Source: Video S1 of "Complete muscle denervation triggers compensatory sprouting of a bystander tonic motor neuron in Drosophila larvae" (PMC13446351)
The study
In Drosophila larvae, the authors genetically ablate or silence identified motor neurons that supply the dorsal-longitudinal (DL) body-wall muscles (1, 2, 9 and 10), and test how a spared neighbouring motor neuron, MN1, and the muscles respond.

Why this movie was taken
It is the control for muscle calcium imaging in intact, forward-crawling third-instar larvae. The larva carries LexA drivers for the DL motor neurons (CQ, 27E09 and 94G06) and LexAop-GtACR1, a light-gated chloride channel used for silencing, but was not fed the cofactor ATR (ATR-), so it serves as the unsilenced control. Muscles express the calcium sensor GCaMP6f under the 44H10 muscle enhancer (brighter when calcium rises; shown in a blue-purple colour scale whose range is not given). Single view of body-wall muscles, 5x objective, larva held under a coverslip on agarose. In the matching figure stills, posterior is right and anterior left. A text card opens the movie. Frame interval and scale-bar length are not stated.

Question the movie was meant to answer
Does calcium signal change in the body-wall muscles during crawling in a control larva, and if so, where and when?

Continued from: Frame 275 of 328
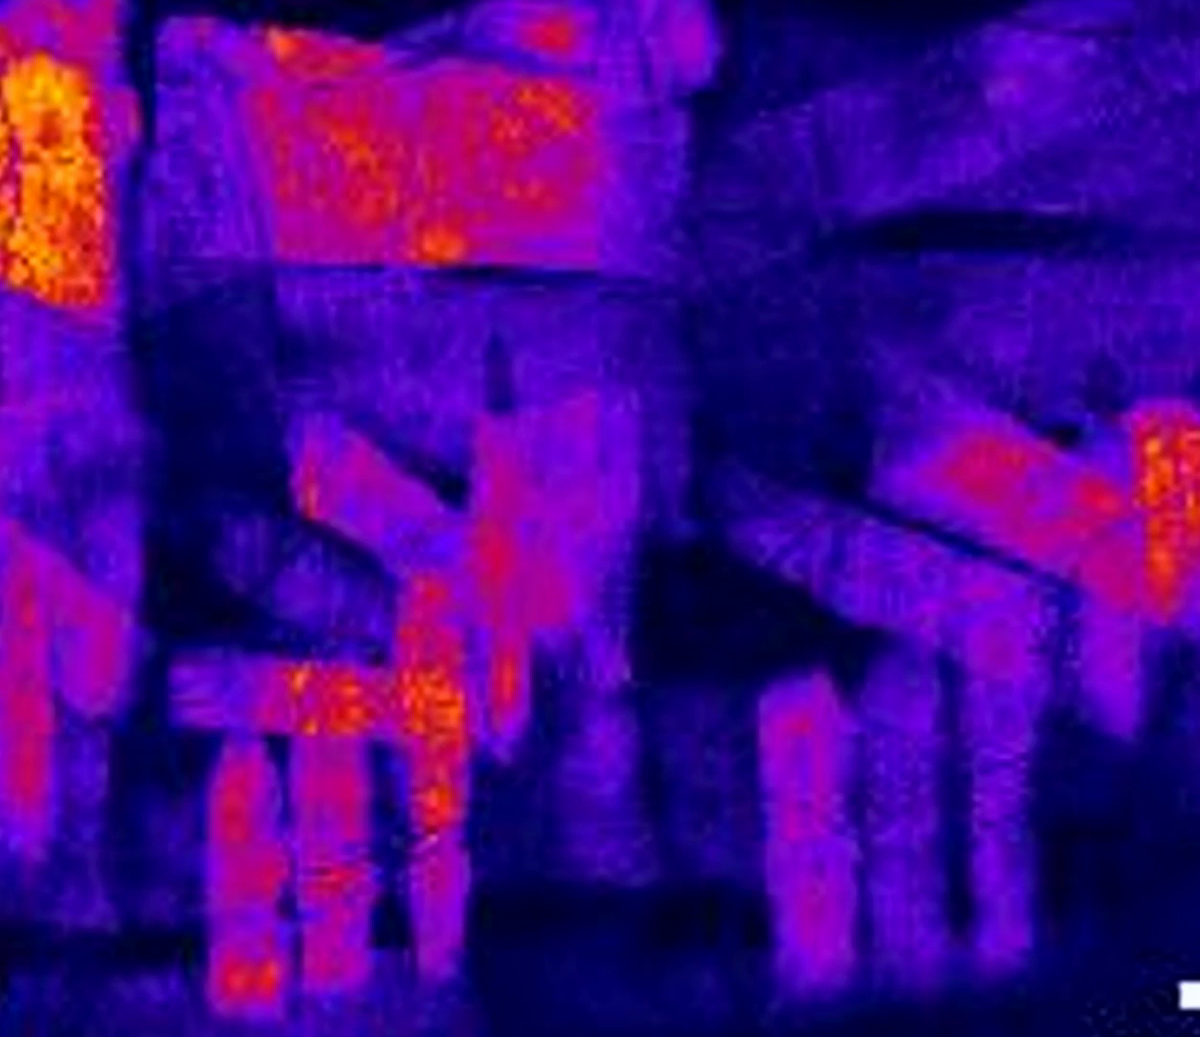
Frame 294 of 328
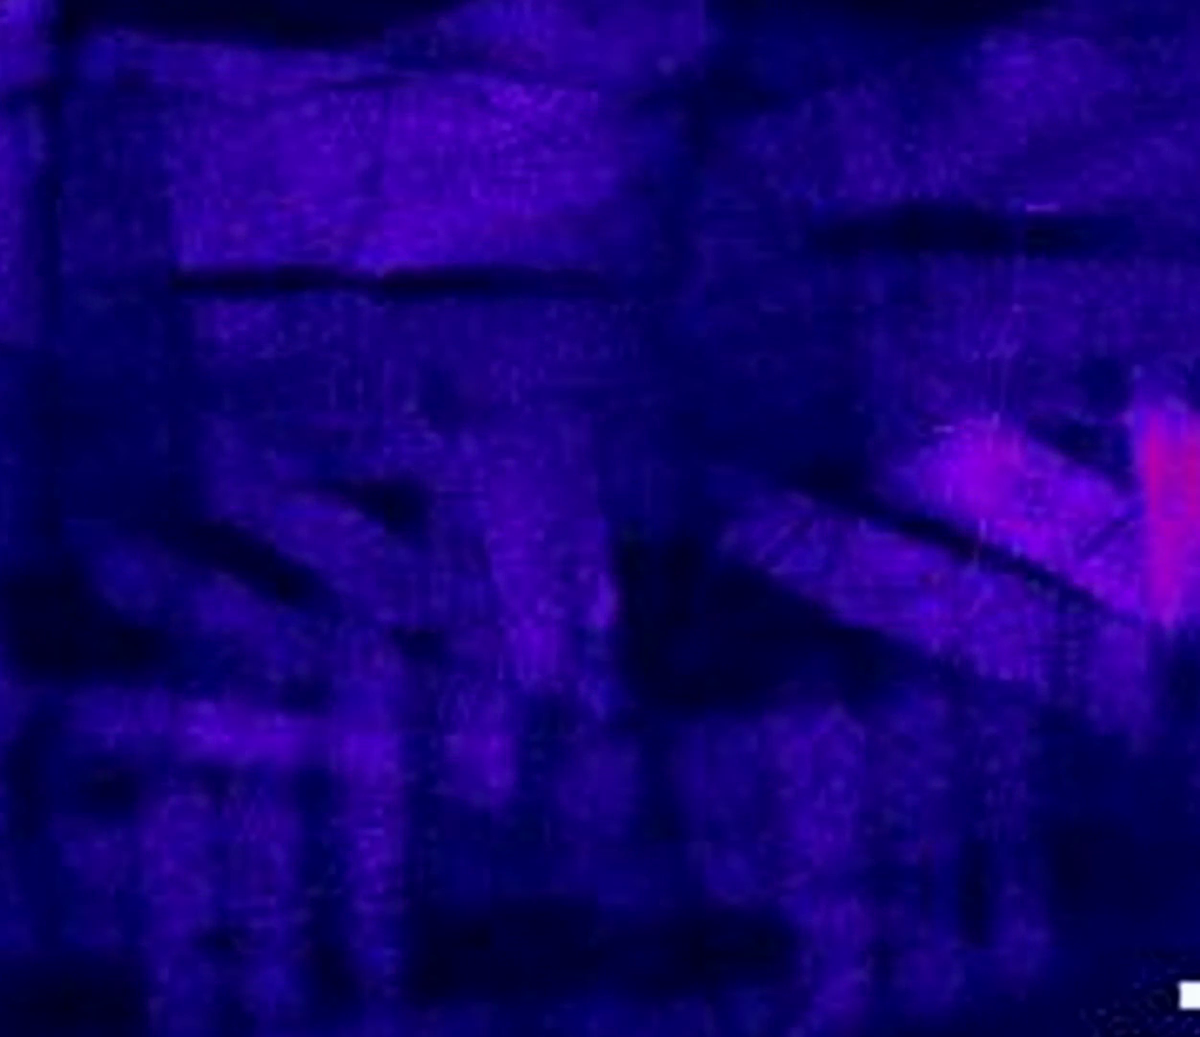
The central segment has nearly finished its cycle: its muscles are back to low calcium and being stretched out again. GCaMP6f falls steadily over successive camera images across muscle 9's territory until it is close to its resting level and only somewhat above muscle 10's, as expected once motor drive ends and calcium is pumped back into stores. The thin fibre along the dorsal ends of the transverse muscles, which lit late, and a transverse muscle crossing it also fade late, so these later recruits are switched off later too.

The far border keeps moving forward while the rear border hardly shifts, bringing the segment to more than nine tenths of its resting length, and the cleft between 9 and 10 lengthens and clears, fitting fibres that thin as they extend. Lengthening dilutes the sensor too, but such a large fall points mainly to calcium.

Ahead, the visible end of the active segment dims as that segment moves out of view, so the front can no longer be followed. Behind, a transverse muscle and the oblique fibre just dorsal to the long-dim one fade last despite their segment's earlier recruitment. Their steady decline argues against a new wave; prolonged drive, slower clearance or more sensor could explain it.

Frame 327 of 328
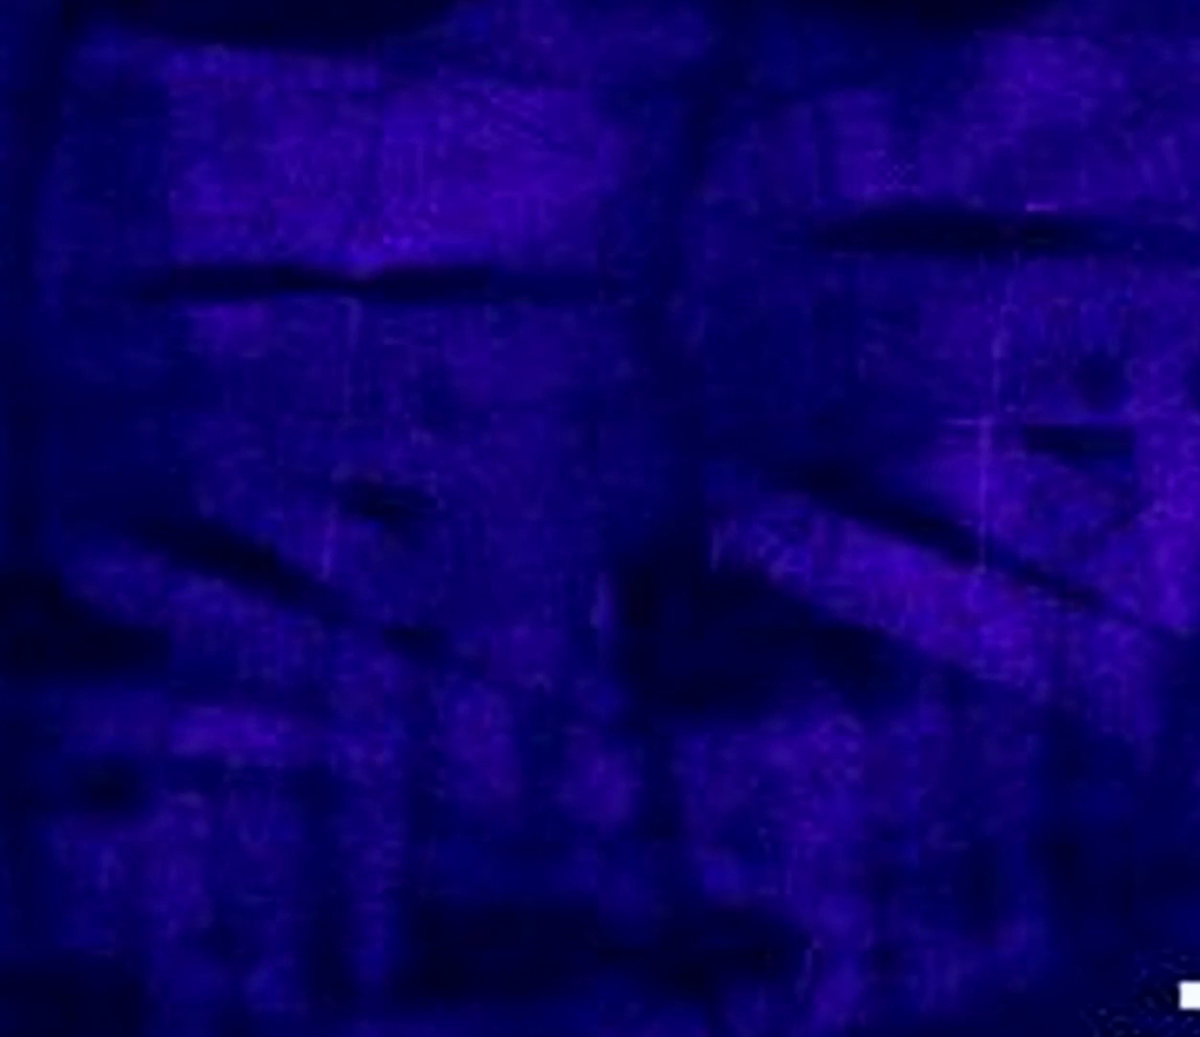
The body wall has returned to rest behind the wave. In the rear segment, the last active oblique and transverse muscles lose most of their GCaMP6f signal over several camera images without much movement of their outlines, so falling calcium explains this better than stretching. Drive has probably ended and stores are taking calcium up again.

In the central segment, the lingering transverse signal also fades. Muscle 9 stays slightly brighter than 10, much as before the wave, so this residue need not be raised calcium. The cleft between them extends a little farther forward as the far border advances, and the segment is back to nearly its resting length.

No second wave appears. This unsilenced larva therefore shows one tail-to-head calcium wave, assuming the figure's orientation, with longitudinals generally leading transverse muscles. All four dorsal-longitudinal muscles show signs of activity: 10 and 2 first, then 9 most strongly, while muscle 1 was seen only as a sloping band in the rear segment. "All four strongly active" is therefore well supported for 9, more modestly for 10 and 2, and least directly for 1.

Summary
In crawling, ventral nerve cord motor neurons recruit body-wall muscles segment by segment. Glutamate depolarises each fibre, calcium enters and drives shortening, and GCaMP6f reports the rise. After the title card and a held image, the recording runs from frame 123, and the fibres stayed dim and extended through 165. Calcium first rose in the rear neighbouring segment (167–180). In the central segment muscle 10 led (from 180), joined by muscle 2 and the lateral longitudinal fibres (212–231), while the segment was first carried slightly backward at constant length. Muscle 9 and the transverse muscles became strong at 237–244 as the segment shortened, reaching about three quarters of its resting length by 256–269, just after peak calcium. The segment ahead was recruited by 263 as longitudinal calcium behind was falling. The central segment re-lengthened from about 275, probably stretched by its contracting neighbour, and both visible segments were dim by 327. The body wall ended about 0.4 of a segment length farther along in the direction the wave travelled, as expected after one forward stride. Each camera image is shown for six or seven file frames, so order is known to about one image, but the frame interval is not given and speeds cannot be stated.

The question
Yes, calcium signal changes in this control larva's body-wall muscles, and the movie shows that clearly. It is low in frames 123–165, rises in the rear segment (167–180), in the central segment (180–263, highest around 250–263) and in the segment ahead (about 250–275), then returns near baseline (294–327). The size and unevenness of the rises make sensor crowding during shortening an insufficient explanation. Fibre by fibre, the sloping edges of muscles 1 and 2 help: 10 and 2 rise first and modestly, 9 later and most strongly, and a band matching muscle 1 stays active late in the rear segment. This order agrees with that reported for younger larvae, with 2 and 10 in the first group, 9 in the second and 1 in the third (PMC6994239). Muscle 1 is the least certain, because it overlaps 9. One larva, one wave and no silenced animal here cannot show what GtACR1 changes.

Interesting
1. Transverse muscles rise after the longitudinals (231–244) and, in the rear segment, stay bright longer (250–263). They may stiffen the segment or help it re-lengthen. The lag is fairly sure and matches other larval work (PMC6994239, PMC4980426); its function is a guess. Transverse muscles can also contract together in all segments between waves (PMC10409504), but no such rise is seen here before or after the wave. Test: faster imaging with segment length measured, then silencing transverse motor neurons.

2. Muscle 9 starts about nine camera images after muscle 10 yet brightens about twice as far up the display scale (244–263), although it was only slightly brighter at rest. The part of 9 outside muscle 1's outline is as bright as the rest early in the rise, so overlap alone is unlikely; motor drive, calcium handling or sensor amount may differ. Sure of the order, moderately sure of the difference, unsure of the cause. Test: depth-resolved imaging with a calcium-insensitive reference, plus recordings from both fibres.

3. Two neighbouring oblique fibres in the rear segment switch off at very different times. The one that stays dim while its neighbours activate lights up by 244 and is nearly back to rest by 263, whereas the parallel fibre just dorsal to it stays raised until after 301. Their motor neurons may stop firing at different phases, perhaps to steady the relaxing segment, or a transverse muscle over the second fibre may add signal. Low to moderate confidence, from one pair of fibres. Test: compare their timing across segments and waves while imaging their motor neurons.

